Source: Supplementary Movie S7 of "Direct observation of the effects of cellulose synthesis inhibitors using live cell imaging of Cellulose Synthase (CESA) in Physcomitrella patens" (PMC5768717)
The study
The authors tag cellulose synthase (CESA) proteins with the fluorescent protein mEGFP in the moss Physcomitrella patens, and film them in tip-growing protonemal filaments with and without two cellulose synthesis inhibitors, DCB and isoxaben.

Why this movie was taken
It is the representative DCB recording for PpCESA8; separate movies show the solvent control and isoxaben. The cell is from a ppcesa8 knockout line expressing mEGFP-PpCESA8 from the rice Actin1 promoter. It was mounted on an agar pad containing 20 µM DCB, with imaging started within 10 min. Single greyscale panel: bright signal is mEGFP-PpCESA8, viewed at or near the cell surface by variable angle epifluorescence (100x TIRF objective). The authors distinguish small particles, taken as cellulose synthesis complexes, from CESA-containing vesicles by size, speed and brightness. One frame every 2 s; the printed clock (min:s) runs from 00:00 to 10:00. Scale bar probably 5 µm, as in the matching figure; its length is not printed on the movie.

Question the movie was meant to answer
How do mEGFP-PpCESA8 particles behave over time in a DCB-treated cell, in number, position and movement?

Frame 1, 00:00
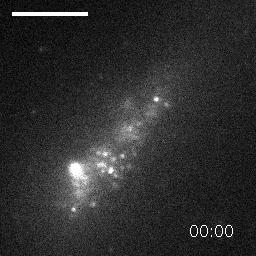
This is part of a tip-growing moss protonemal cell, in which tagged PpCESA8 replaces the missing native protein. In plants generally, CESAs assemble into complexes in the endomembrane system, travel through the Golgi and vesicles, and are inserted into the plasma membrane. There each complex spins glucan chains into a microfibril, and because the fibril is anchored in the wall, polymerization is thought to push the complex through the membrane. Particle movement is therefore a proxy for synthesis, while particle number reflects delivery against removal.

DCB separates these readouts. In Arabidopsis it was first reported to stop complexes, which accumulate in the membrane, although automated tracking later found only about a 35% slowing (PMC5678151); in the moss Funaria, freeze-fracture suggested it fragments and clears them.

The cell has already had some minutes of DCB, so this is not an untreated baseline. It still holds PpCESA8 at or near its surface: about a dozen small particles, mostly clustered in one region, with a few isolated ones further along the cell. The small ones are candidate synthesis complexes. The far brighter body beside the cluster, roughly 1 µm across if the bar is 5 µm, is too large for a single complex and is probably a Golgi body or vesicle cluster. The haze is likely deeper, out-of-focus PpCESA8. One frame cannot show movement, or which end is the tip.

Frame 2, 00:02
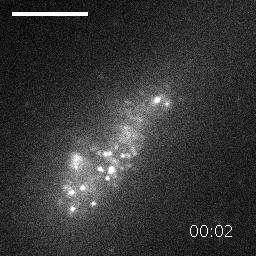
The cell's PpCESA8 pool is already separating into a fast and a slow population. Within 2 s the very bright body has dimmed to a diffuse patch centred about half a micrometre away (if the bar is 5 µm). Neighbouring particles did not fade with it, so bleaching is unlikely. It has probably moved deeper or partly dispersed, which fits a Golgi body or vesicle cluster carried by the cytoskeleton. Two compact spots now sit 1 to 2 µm from its former position, and others have sharpened in the cluster. They may be vesicles arriving at the cortex, but a slight focus shift could also have revealed them, and nothing links them to the body.

Several particles, including the isolated pair along the cell and the brightest in the cluster, held position. That does not show a DCB stall: in Arabidopsis, complexes travel at hundreds of nanometres per minute, so even active ones would barely shift in 2 s.

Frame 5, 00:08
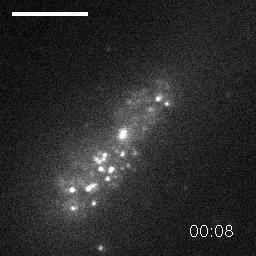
The cell is still moving CESA-containing compartments through its cortex several minutes into DCB. As the diffuse patch faded from its old site, a second large, bright body appeared about 4 µm away. The patch was still faintly visible then, so the two are probably separate Golgi bodies or vesicle clusters. If one body accounts for the last two sightings, it travelled about 1.5 µm in 2 s and now lies just beyond the cluster. Near 0.7 µm/s, that is far too fast for glucan polymerization and fits motor-driven transport along the cytoskeleton.

A smaller bright spot on the cluster's flank brightened, shifted a few tenths of a micrometre and became elongated, perhaps two vesicles side by side.

The distal pair and a trio inside the cluster persist almost in place, as expected for membrane-held complexes or tethered compartments. Six seconds is still too short to tell stalled complexes from active ones, and no net loss of particles is evident.

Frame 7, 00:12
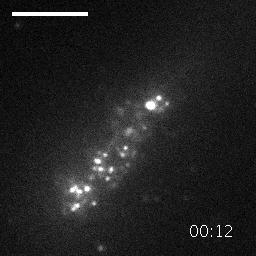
The cell is still running long-range transport of CESA-containing compartments, and this transport is stop-and-go. The large bright body beyond the cluster apparently travelled about 2.3 µm along the cell in 2 s (if the bar is 5 µm), then slowed to roughly 0.4 µm over the next 2 s, ending beside the distal pair. That pattern fits a Golgi body or vesicle cluster carried by cytoskeletal motors and then pausing or being tethered, though one body sinking as another rose cannot be excluded. It is rounder and brighter now, so it probably lies closer to the membrane. Nothing shows that it delivers PpCESA8 there.

The elongated spot on the cluster's flank lost its fainter half while the brighter half stayed, supporting the two-vesicle reading. New spots appeared beside static ones at that end.

The distal pair and the cluster trio remain fixed, as membrane-held particles would, even as a fast compartment stops alongside. Twelve seconds still cannot reveal a DCB stall, since active complexes would move under 0.1 µm.

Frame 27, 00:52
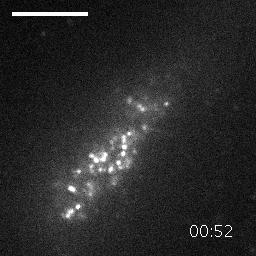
The cell has passed its mobile compartments on and kept a larger set of nearly stationary PpCESA8 particles. The large body backed away from the distal pair and had broken up or left by about 00:20. Other bright bodies appeared and vanished within seconds at the opposite end, as expected for motor-driven Golgi bodies or vesicle clusters.

Along the cluster's flank, new particles joined two existing ones between about 00:28 and 00:38, forming a file of five or six that is still there. They may be complexes or small vesicles held along a cytoskeletal track, or newly in focus; no filament is labelled.

Membership of the cluster changed without visible travel. One particle of the first trio was lost between 00:24 and 00:30, while its other two stayed within about 0.1 µm for 40 s. By about 00:28 a new compact trio had formed at the cluster's edge, beside an older particle. Complexes moving at Arabidopsis rates would cover roughly 0.13 to 0.23 µm in 40 s, so the stationary particles begin to favour stalling or tethering, without proving a DCB effect. Particles are not being cleared overall.

The brighter member of the distal pair left its site by about 00:32, while its fainter partner stayed.

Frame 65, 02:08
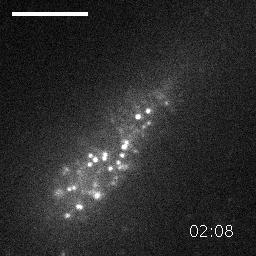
The cell now shows its two PpCESA8 populations clearly: a largely immobile set that remains while bulk carriers come and go around it. At least six particles in the cluster and along its flank stayed within about 0.1 µm for 76 s (if the bar is 5 µm), when complexes moving at Arabidopsis rates would cover roughly 0.25 to 0.45 µm. This strengthens the case for stalling or tethering, as expected if DCB blocks the polymerization that drives movement, but only the solvent control can attribute it to the drug. Two others shifted about 0.15 µm, so the arrest may not be uniform.

The pool is still turning over. A bright particle appeared distal to the cluster between about 01:04 and 01:18 and has stayed there, like a docked vesicle or a newly delivered complex. The distal end of the flank file thinned, and a few fainter cluster spots faded, through removal, bleaching or focus change. Large bodies, probably Golgi or vesicle clusters, flared near the proximal particles around 01:30 and 01:56, so trafficking continues. Wholesale clearance is not evident.

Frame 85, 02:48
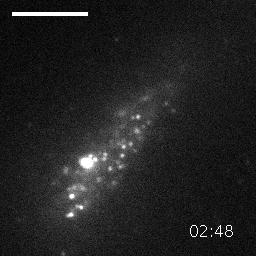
The cell keeps carrying large PpCESA8 compartments past particles that do not move with them. A large body, probably Golgi or a vesicle cluster, reached the cluster trio by about 02:14 and lingered, shifting irregularly beside it until 02:28. It was gone by 02:34, yet the trio was still there, one member fainter and slightly displaced. A similar body is back at the site now and hides that member. The trio is therefore probably held by the membrane, wall or a fixed tether rather than riding with the carriers. One faint spot surfaced nearby by 02:42, but nothing shows delivery.

At least six particles moved less than about 0.05 µm in 40 s, against 0.13 to 0.23 µm at Arabidopsis rates, extending the evidence for arrest. Turnover continues elsewhere: one of two bright distal particles vanished by 02:14, and proximal spots shifted, merged or elongated, as vesicles might. The general dimming is probably display rescaling around the bright body, since most cluster particles remain in place; it is not evidence of clearance.

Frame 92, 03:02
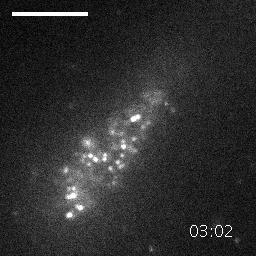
The cell is shuttling a large PpCESA8 compartment back and forth through the cluster without dragging its particles along. If it is one body, it moved about 1 µm away from the trio between 02:50 and 02:52, returned by 02:56, paused from 02:58 to 03:00, then shifted and dimmed. Such reversals resemble cytoskeletal transport of a Golgi body or vesicle cluster more than steady bulk streaming. With the body gone, the trio and neighbouring pair are still at their sites, supporting independent anchoring. Fourteen seconds adds little on stalling, since active complexes would move under 0.1 µm.

A smaller compartment flared between the cluster and the bright distal particle, then disappeared by 03:00. Beside that particle, a weak neighbour about 0.3 µm away became equally bright by 02:58 and has stayed. This could be vesicle docking, but no path links the two events and insertion is not shown. Faint particles became clearer as the body dimmed, supporting display rescaling rather than clearance.

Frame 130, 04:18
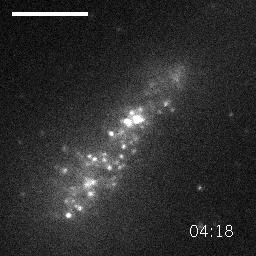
The cell is concentrating PpCESA8 at one distal site while most of its small particles stay put. A third particle joined the close pair beyond the cluster by 03:08, on its cluster side, making a short row that flared into a broad body at 03:14 and was clear again by 03:24. By 03:40 the far end of the row had swollen into a persistent large body, and within the last 2 s a second large body appeared beside it. Single complexes would not account for this, so compartments, probably vesicles or Golgi, may be gathering or tethered among smaller docked ones. Rising from deeper cytoplasm would look similar, and membrane insertion is not shown. Nearer the cluster, a bright particle appeared within 2 s at 03:44 and has persisted while its neighbours did not change, which fits a vesicle arriving better than a focus shift.

At least six particles in the cluster, along its flank and at the proximal end moved under 0.1 µm in 76 s, against 0.25 to 0.45 µm at Arabidopsis rates. Their slight common shift suggests drift, strengthening the case for stalling or tethering. A large body visited the trio around 03:40 and left it behind again. The bright proximal body broke up or left, and one flank particle faded, but loss remains local rather than wholesale.

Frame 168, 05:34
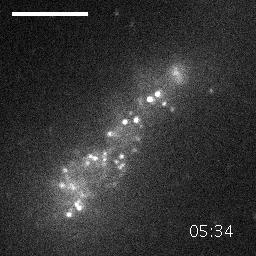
The cell has carried most of the PpCESA8 away from the distal site but left compact particles there. The second large body was brief, the remaining one shrank in stages, and by 05:22 two bright particles were left. One of them had been a compact member of the row throughout, so a passing Golgi body or vesicle cluster probably overlay smaller, tethered compartments. Whether it delivered any of them is unknown.

A separate large body then crossed the row: it appeared about 1 µm to one side at 05:08, lay over the compact particle at 05:10 and was about 0.8 µm beyond it at 05:12, if it is one body. At roughly 0.4 to 0.5 µm/s this is cytoskeletal transport, and the particle it crossed stayed in place. Another body flared nearby between 05:20 and 05:24 and left equally fast.

Farther distally, a bright particle appeared by 04:30 and stayed, and a second joined it by 05:20. Both outshine the cluster particles, suggesting vesicles or grouped complexes.

At least six cluster, flank and proximal particles again moved under 0.1 µm in 76 s, against 0.25 to 0.45 µm at Arabidopsis rates, extending the evidence for stalling or tethering. Two flank particles were lost, one fading by 04:44 and the other by about 04:56, while proximal compartments kept rearranging. PpCESA8 is turning over locally, not being cleared wholesale.

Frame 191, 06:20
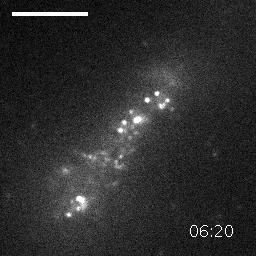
The cell keeps adding and removing PpCESA8 in the distal stretch, while its core particles remain nearly fixed. Beyond the cluster, one of the close pair broadened from about 06:04 into a large body beside its partner, and a compact spot beside the partner became bright by 06:20. The isolated particle on the cluster side of that pair faded and was lost by about 05:56, after a diffuse compartment crossed its site. Farther distally, one particle was replaced by two flanking spots about 0.3 µm away. Vesicle tethering and departure could explain this exchange, but insertion and internalization are not resolved.

At least five cluster, flank and proximal particles kept their sites within about 0.1 µm over 46 s, against 0.15 to 0.27 µm at Arabidopsis rates. One bright distal particle shifted nearly 0.2 µm, but it began elongated, so two overlapping objects could explain this as well as active movement.

Large bodies flared and left at both ends, so transport continues. The cluster is losing signal at particular sites: measured against the cell-free background, the two particles beside the trio fell by about half in place while a trio member held its brightness. Display scaling cannot explain that difference. Gradual loss of CESA from stationary particles or bleaching could, and it is local rather than wholesale clearance.

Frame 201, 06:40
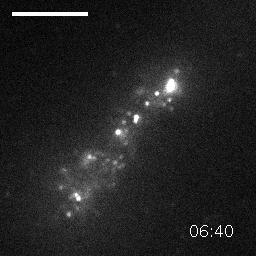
The cell has moved another large PpCESA8 compartment, probably a Golgi body or vesicle cluster, into its distal end. Diffuse signal there condensed by about 06:34 and became a bright, compact body by 06:40. Gathering in place or rising from deeper cytoplasm could look the same. The wider dimming accompanies it and is probably display rescaling, not clearance.

Two bright distal particles shifted by about 0.2 and 0.15 µm (if the bar is 5 µm) between 06:22 and 06:34, then barely moved. The first made a step of about 0.2 µm within 2 s. Such stepwise movement, at least twice as fast as Arabidopsis complexes, fits tethered vesicles being repositioned, or overlapping objects exchanging, better than synthesis. A particle beside them held its place, arguing against drift.

At the proximal end, a large body dispersed by 06:26, leaving a compact particle that a second spot had joined by 06:40. Other compartments flared near the distal close pair and vanished within seconds. The cluster trio and main flank particle stayed within about 0.1 µm, but 20 s is too short to add much evidence of stalling.

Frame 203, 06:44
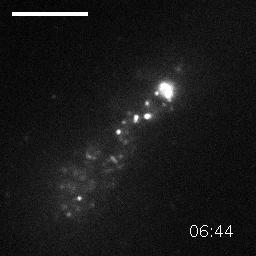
The cell is moving its large PpCESA8 compartments again, while most smaller bright particles beside them stay put. The body at the distal end, probably Golgi or a vesicle cluster, shifted about 0.45 µm toward the cluster in 4 s (if the bar is 5 µm) and now covers one small particle. The bright particle on its cluster side kept its place, so contact with the body did not carry it along.

A second compartment became bright within 2 s, about 0.8 µm from the elongated close pair. A faint spot lay roughly 0.45 µm away at 06:42; it could be the same object travelling along the cytoskeleton and rising, but the link is unproven. The close pair and its neighbours did not move.

At the proximal end, the newly joined spot separated by 06:42 and was lost by 06:44, leaving its compact partner, so that association was brief. Some cluster particles blurred or formed a short streak, perhaps from overlap or a passing carrier. The wider dimming again accompanies brighter bodies and does not show clearance. Four seconds cannot test stalling.

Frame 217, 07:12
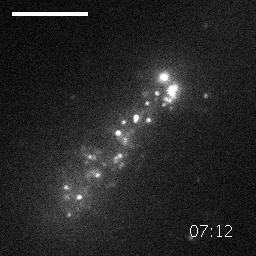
The cell has redistributed its distal PpCESA8 compartments while most small particles beside them kept their sites. The large body, probably Golgi or a vesicle cluster, spread over its small neighbour at 06:48, then uncovered it in place by 06:50. It was smaller by 07:08, when diffuse signal appeared alongside, and by 07:12 this was a second compact body about 1 µm away (if the bar is 5 µm). The body may have split, or a separate compartment may have risen from deeper cytoplasm.

The compartment next to the close pair had left by 06:46. A compact particle appeared near its site at 07:00 but was not fixed: it shifted roughly 0.3 µm away by 07:04 and back by 07:10, as a small vesicle on a loose tether might. The gap gives no evidence that the compartment delivered it. Another bright compartment joined a static particle at 07:08 and was gone by 07:12, leaving the particle behind.

At least six small particles stayed within about 0.1 µm, consistent with tethering or stalling, though 28 s is a weak test. Faint cluster spots reappeared as the body dimmed, supporting display rescaling over clearance at this moment.

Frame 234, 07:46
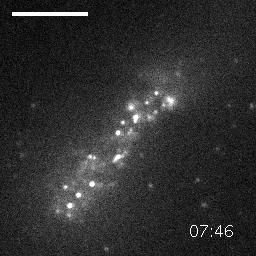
The cell has dispersed its large distal PpCESA8 compartments and brought new bright particles to the proximal end. One distal body faded by 07:24. The other broke into two spots by 07:28, stretched into a streak by 07:32, then gathered again by 07:36 and stayed compact, as a vesicle cluster loosening and regathering might.

Proximally, a compact spot formed by 07:28, flared, shifted about 0.45 µm by 07:34 (if the bar is 5 µm), then nearly stopped. Another appeared within 2 s at 07:34 and has stayed. Fast movement followed by arrest fits vesicles carried in and tethered, though insertion is not shown. The unsettled particle beside the close pair became elongated by 07:36, separated into two spots by 07:42 and has left only diffuse signal, while a separate compartment flared on the pair's other side.

At least six small particles moved under 0.1 µm in 34 s, against 0.11 to 0.20 µm at Arabidopsis rates, which adds modestly to the case for stalling. One proximal particle shifted about 0.13 µm, so arrest may not be uniform.

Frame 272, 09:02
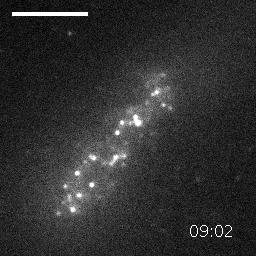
The cell has placed a new compact PpCESA8 particle at its cortex and then run large compartments past it repeatedly. Diffuse signal beside the well-spaced bright particles at 07:58 became a bright spot by 08:06 and a compact particle by 08:08, which has held its site to 09:02. Large bodies came afterwards: one overlay the particle at 08:12 and was gone by 08:14, a lobed one covered a neighbouring particle at 08:24, and another lay about 1 µm away from 08:26 to 08:36. Further flares ended by 08:50, and both particles remain where they were. The order matters, because these bodies did not leave the particle behind. Its arrival is a candidate for delivery: in Arabidopsis, small CESA compartments derived from the Golgi can release complexes into the membrane (PMC10656550). A tethered vesicle would look the same, and insertion is not resolved.

Nearby, one particle moved about 0.3 µm by 08:04 (if the bar is 5 µm), mostly within 10 s, then stopped for nearly a minute, more like vesicle repositioning and tethering than steady synthesis. At the opposite end, the large body dispersed by 08:12.

At least five particles moved under 0.1 µm in 76 s, against 0.25 to 0.45 µm at Arabidopsis rates. That strengthens the case for stalling or tethering while delivery traffic continues, with no wholesale clearance.

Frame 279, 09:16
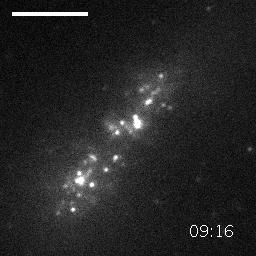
The cell is moving large PpCESA8 compartments around particles that hold their sites. In the middle of the labelled region, a bright body, probably a Golgi body or vesicle cluster, lay beside the bright close pair by 09:12. If it is one body, it moved about 0.7 µm away by 09:14 and back by 09:16 (if the bar is 5 µm). Such reversal fits cytoskeletal transport. One pair member and the two compact particles alongside kept their places throughout.

Among the well-spaced particles, another body appeared within 2 s at 09:14, partly covering one particle. By 09:16 it had shifted roughly 0.5 µm, leaving that particle in place. Another particle there dimmed, perhaps partly through display rescaling.

Between these groups, a branched bright patch became compact by 09:04, and a separate particle appeared about 1 µm from it by 09:06. That particle has since held its site, like a tethered vesicle or newly delivered complex, but no path links it to the patch. Fourteen seconds cannot test stalling; widespread particle loss is still not evident.

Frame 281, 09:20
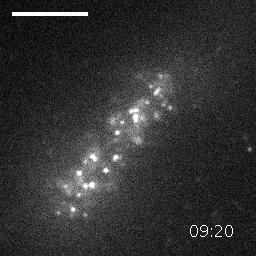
The cell is breaking up or carrying off its large PpCESA8 compartments within seconds, while small particles outlast them. The body beside the close pair left by 09:18, when one body covered a compact particle about 1.2 µm away and a smaller spot lay about 0.7 µm away (if the bar is 5 µm). It may have split, or separate carriers may have surfaced. By 09:20 the covered particle was exposed in place, only diffuse signal remained near the smaller spot, and a new elongated body adjoined the close pair, which was still at its site.

Among the well-spaced particles, the other body gave way to two spots on opposite sides, each about 0.6 µm off. Both were gone by 09:20, when a spot appeared beside a static particle. A tubular or clustered carrier coming apart would look like this, as would exchange with deeper cytoplasm.

At least six particles held position, consistent with tethering, though 4 s cannot test stalling. Fainter spots and haze emerged as the bodies dimmed, probably from display rescaling rather than new delivery.

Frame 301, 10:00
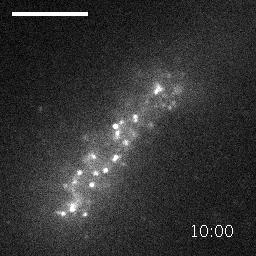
The cell ends the recording with CESA delivery traffic still running around particles that barely move. At least six small particles stayed within about 0.05 µm for 40 s (if the bar is 5 µm), against 0.13 to 0.23 µm at Arabidopsis rates, as expected for stalling or tethering.

Large carriers left by the same sites. One apparently travelled toward a static particle from 09:22, reached it at 09:26 and was gone by 09:28; another flared at the end of the labelled region at 09:46 and left within seconds. Both left their neighbour in place. A branched string of compartments, probably vesicles or Golgi fragments, appeared at 09:54 and had dispersed by 09:56.

Turnover continued. At 09:28 a large body appeared against the two compact particles, and by 09:30 it was gone and a new bright particle stood at its edge, where there had been none at 09:26. That particle persisted, with one step of about 0.14 µm. This is a clear delivery candidate, although a tethered vesicle would look the same. One of the well-spaced particles, after holding its site, faded and disappeared there by about 09:46.

Over ten minutes, particles were exchanged locally rather than cleared wholesale, unlike the Funaria freeze-fracture prediction. Arrest with continuing delivery fits DCB blocking synthesis, but this recording alone cannot attribute it to the drug.

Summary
In plants, vesicles and Golgi bodies deliver CESA to the plasma membrane, where glucan polymerization is thought to drive the complexes along. This cell showed two tagged PpCESA8 populations after some minutes in DCB. Small particles, candidate complexes or tethered vesicles, scarcely moved. Large, bright compartments, probably Golgi bodies or vesicle clusters, travelled, reversed, paused and dispersed within seconds, beginning in the first 12 s and continuing to 10:00.

Distinct surface particles rose in the first seconds, perhaps partly by focus, in a central cluster and along its flank. Compartments repeatedly covered small particles without carrying them off (02:14–02:34, 05:08–05:12, 06:44–06:50, 09:12–09:20). From 03:08 to 05:34, compartments gathered at a distal site (its relation to the growing tip is unknown) and dispersed, leaving compact particles. Later, particles appeared and disappeared at both ends while the original cluster thinned. New particles settled at 08:06 and 09:30, the second where a large body had just been; either could be delivery, but insertion was not resolved.

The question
Largely, for this cell. Tracked particles shifted a median of about 0.05 µm per minute (if the bar is 5 µm), and about four in five stayed under 0.1 µm. In the matching solvent movie the same tracking gave about 0.34 µm, within the published Arabidopsis range of roughly 0.2–0.4 µm/min (PMC5678151), and only 5% stayed under 0.1 µm. One flank site shifted under 0.1 µm in 5.5 min. So movement is strongly reduced, as expected if DCB blocks synthesis; isoxaben gave a similar arrest (about 0.05 µm), so it is not peculiar to DCB. One cell per treatment cannot exclude cell-to-cell variation, tethered vesicles, or replacement at one site. In position, the central cluster fell from about 11–15 lasting particles to 5–8 while others appeared elsewhere. In number, the whole labelled strip stayed near 20–28, so turnover was local, without wholesale clearance. Focus, bleaching and per-frame display scaling limit counts.

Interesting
1. Some bright particles moved 0.15–0.45 µm within seconds, then nearly stopped (06:22–06:34, 07:28–07:34, 07:54–08:04). They may be vesicles changing tethers. Moderate confidence; overlapping objects could mimic this. Co-image actin, microtubules and a vesicle marker, then depolymerize each filament system.

2. New particles arrived abruptly, often at full brightness within 2 s while their neighbours did not change (03:44, 04:30, 07:34, 09:28–09:30). At 09:28 a large body occupied the site for one frame. These may be delivery sites that still work in DCB. Moderate confidence for arrival, low for membrane insertion. Combine Golgi and vesicle markers with photobleaching of surface particles, and score arrivals in DCB and solvent.

3. Several cluster particles were lost slowly and in place, unlike these abrupt arrivals: the two beside the trio faded from about 03:00 to 07:00, and another over about 5 min, while one trio member kept about two-thirds of its signal. Stalled complexes might shed CESA or be removed piecemeal. Low confidence; bleaching would also be gradual. Vary the exposure, and track photoconvertible PpCESA8 with membrane and clathrin markers while blocking endocytosis.

